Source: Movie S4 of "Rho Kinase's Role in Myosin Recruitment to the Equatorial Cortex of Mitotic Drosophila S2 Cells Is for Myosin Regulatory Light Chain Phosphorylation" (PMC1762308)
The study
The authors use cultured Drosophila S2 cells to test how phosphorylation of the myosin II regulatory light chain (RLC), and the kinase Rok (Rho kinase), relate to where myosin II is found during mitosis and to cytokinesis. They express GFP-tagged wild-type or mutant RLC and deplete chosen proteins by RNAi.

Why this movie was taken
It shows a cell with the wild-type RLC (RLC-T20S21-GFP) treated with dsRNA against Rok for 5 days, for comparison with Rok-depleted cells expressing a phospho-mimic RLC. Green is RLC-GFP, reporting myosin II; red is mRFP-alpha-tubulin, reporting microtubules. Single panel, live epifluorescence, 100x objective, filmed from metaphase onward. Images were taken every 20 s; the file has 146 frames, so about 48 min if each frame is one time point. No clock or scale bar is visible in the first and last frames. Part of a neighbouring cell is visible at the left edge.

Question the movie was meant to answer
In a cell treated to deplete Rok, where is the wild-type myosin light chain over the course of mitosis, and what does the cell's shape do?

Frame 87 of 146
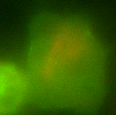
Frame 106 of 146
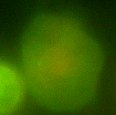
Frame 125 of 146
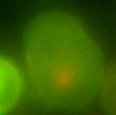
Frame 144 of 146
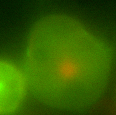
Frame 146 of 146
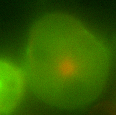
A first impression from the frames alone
A single compact tubulin focus appears late, after the mitotic array has faded, and keeps strengthening in an undivided cell. Seen: the spindle fades, a late-mitotic array forms and becomes diffuse by about frame 106. A new focus tightens by about frame 117 and is strongest at the end. Known: interphase S2 cells generally lack a dominant centrosomal microtubule organiser, and midzone bundles are normally compacted by an ingressing furrow. Here there is no furrow, so compaction would need another cause. Inference: midzone bundles may collapse into one body without constriction, or extra centrosomes may cluster into one aster. Either would be a notable outcome of failed cytokinesis. A focus change could exaggerate the strengthening but would not easily explain about 10 minutes of steady gain at one site.

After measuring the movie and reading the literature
Microtubules gather into one spot after failed division
In one fly cell treated to reduce Rho kinase, which failed to divide, loosely spread microtubule signal tightened over about 13 minutes into one round spot; late spots were also seen in one other undivided cell and in one cell that divided, so the spot is not special to this treatment, and its cause is untested.

The tests that would settle the cause (centrosome or midzone marker, EB1, z-stack) do not exist in these files, so what follows separates what is seen from what is guessed.

Seen, in 1 of 1 Rok-depleted undivided cells: after a wide, multi-cornered spindle the tubulin signal becomes a bar beside a broad mass at frames 82-98. The bar fades, and the broad mass slides down and tightens into one round body. Core over local ring rises from 1.32 at frame 108 to 1.99 at frame 144 while mean red falls slightly, and the body narrows. Neighbour brightness and edge sharpness do not change in step, though the edge test was not validated and some focus contribution remains possible. The focus share of total red dips midway. The body wanders by ten or more pixels and is a tightening of material already there at about frame 102, so 'new' and 'at one site' are not supported.

Elsewhere: a late compact focus appears in 2 of 4 other movies. In S3, the only dividing cell filmed long enough, one sits near the centre of a daughter for about 20 minutes, with a weaker one in the other body, apart from the myosin-bright bridge. In S2, undivided, one arises around frame 60 and ends between dark nuclei. Neither keeps strengthening: S2 falls from 1.67 to 1.39 and S3 holds, then drops. In S1 telophase foci weaken. So a late focus is not peculiar to Rok depletion or to failed division; the long strengthening is seen in one cell only.

Guessed: a post-mitotic aster near the nuclei is my best reading, about 55%, from the round shape, position and faint radiating lines, and the S3 foci. Clustering of several centrosomes is unsupported by any marker. Midzone bundles rounding up without a furrow, about 25%, is favoured by the elongated early S2 focus and disfavoured by the fading bar here. Absence of myosin does not separate them, because Rok loss should remove it.

The paper's stills of this cell end at about frame 97, before the focus, and the text read does not mention it; Fig 2C also stops early. The nearest paper opened, on Polo in S2 cells, shows midzone organisation without a furrow but no late tubulin focus. What remains as new is a description of one cell, of low interest, with a likely ordinary cause.

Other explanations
1. Midzone bundles rounding up without a furrow, about 25%. For: S2 (1 undivided cell) focus first elongated and later between two dark nuclei; a bar-like bundle exists in the main movie at frames 82-98. Against: in the main movie the bar fades while the neighbouring round mass persists; the final focus is round. Not excluded; no marker.
2. Mostly a focal-plane change, about 12%. For: single plane, shrinking half-height radius, moving body. Against: edges do not sharpen in step (unvalidated test); gain lasts about 13 min.
3. Other (bundle seen end-on, non-centrosomal nucleation, tubulin aggregate), about 8%. The cell stays intact to the end, against a dying cell; the rest is untested.

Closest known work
Nearest opened: PMC1894651 (passages). S2 cells depleted of Pavarotti do not furrow, yet Polo-GFP gathers at the midzone and keeps accumulating (10 of 10 cells, by its text). Same: midzone organisation without a furrow. Differs: Polo not tubulin, early after anaphase, no late round focus in passages read. What is left as new: only the description of one late, round, tightening tubulin focus in one undivided Rok-depleted cell.
Others opened at passages: PMC6003134, S2 mitosis by EM, bridge bundles and reformed nuclei in late telophase, no failed cells in passages read; PMC10074082, states that most somatic fly centrosomes lose nucleation in interphase; PMC554097, mammalian cells that fail division have two nuclei and two centrosomes, clustering not shown; PMC528723, Drosophila cytokinesis RNAi screen, late focus not found in passages read; PMC12516129, centrosome-free asters with plus ends inward in frog extract, a precedent for rival 1 only. Search result only, not opened: PMC5287111.

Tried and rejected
Repeated or spliced frames: none. Neighbour brightness as a lamp control: does not follow the focus. Refocus by edge sharpness: no matching trend, but the test was not validated on a known focus step. Tracing the focus to one earlier pole: depends on smoothing, not claimed. Myosin on the focus as a midbody sign: none, uninformative after Rok depletion. Interphase neighbour in S5 as a negative control: ratio 1.06-1.25, 1.44 in the last frame, but several peaks lie at the crop edge, so the control is unreliable and not used. Steady strengthening as a general feature: fails in S2 and S3. Ten searches found no paper reporting this focus; the search covers titles and abstracts of open papers only.

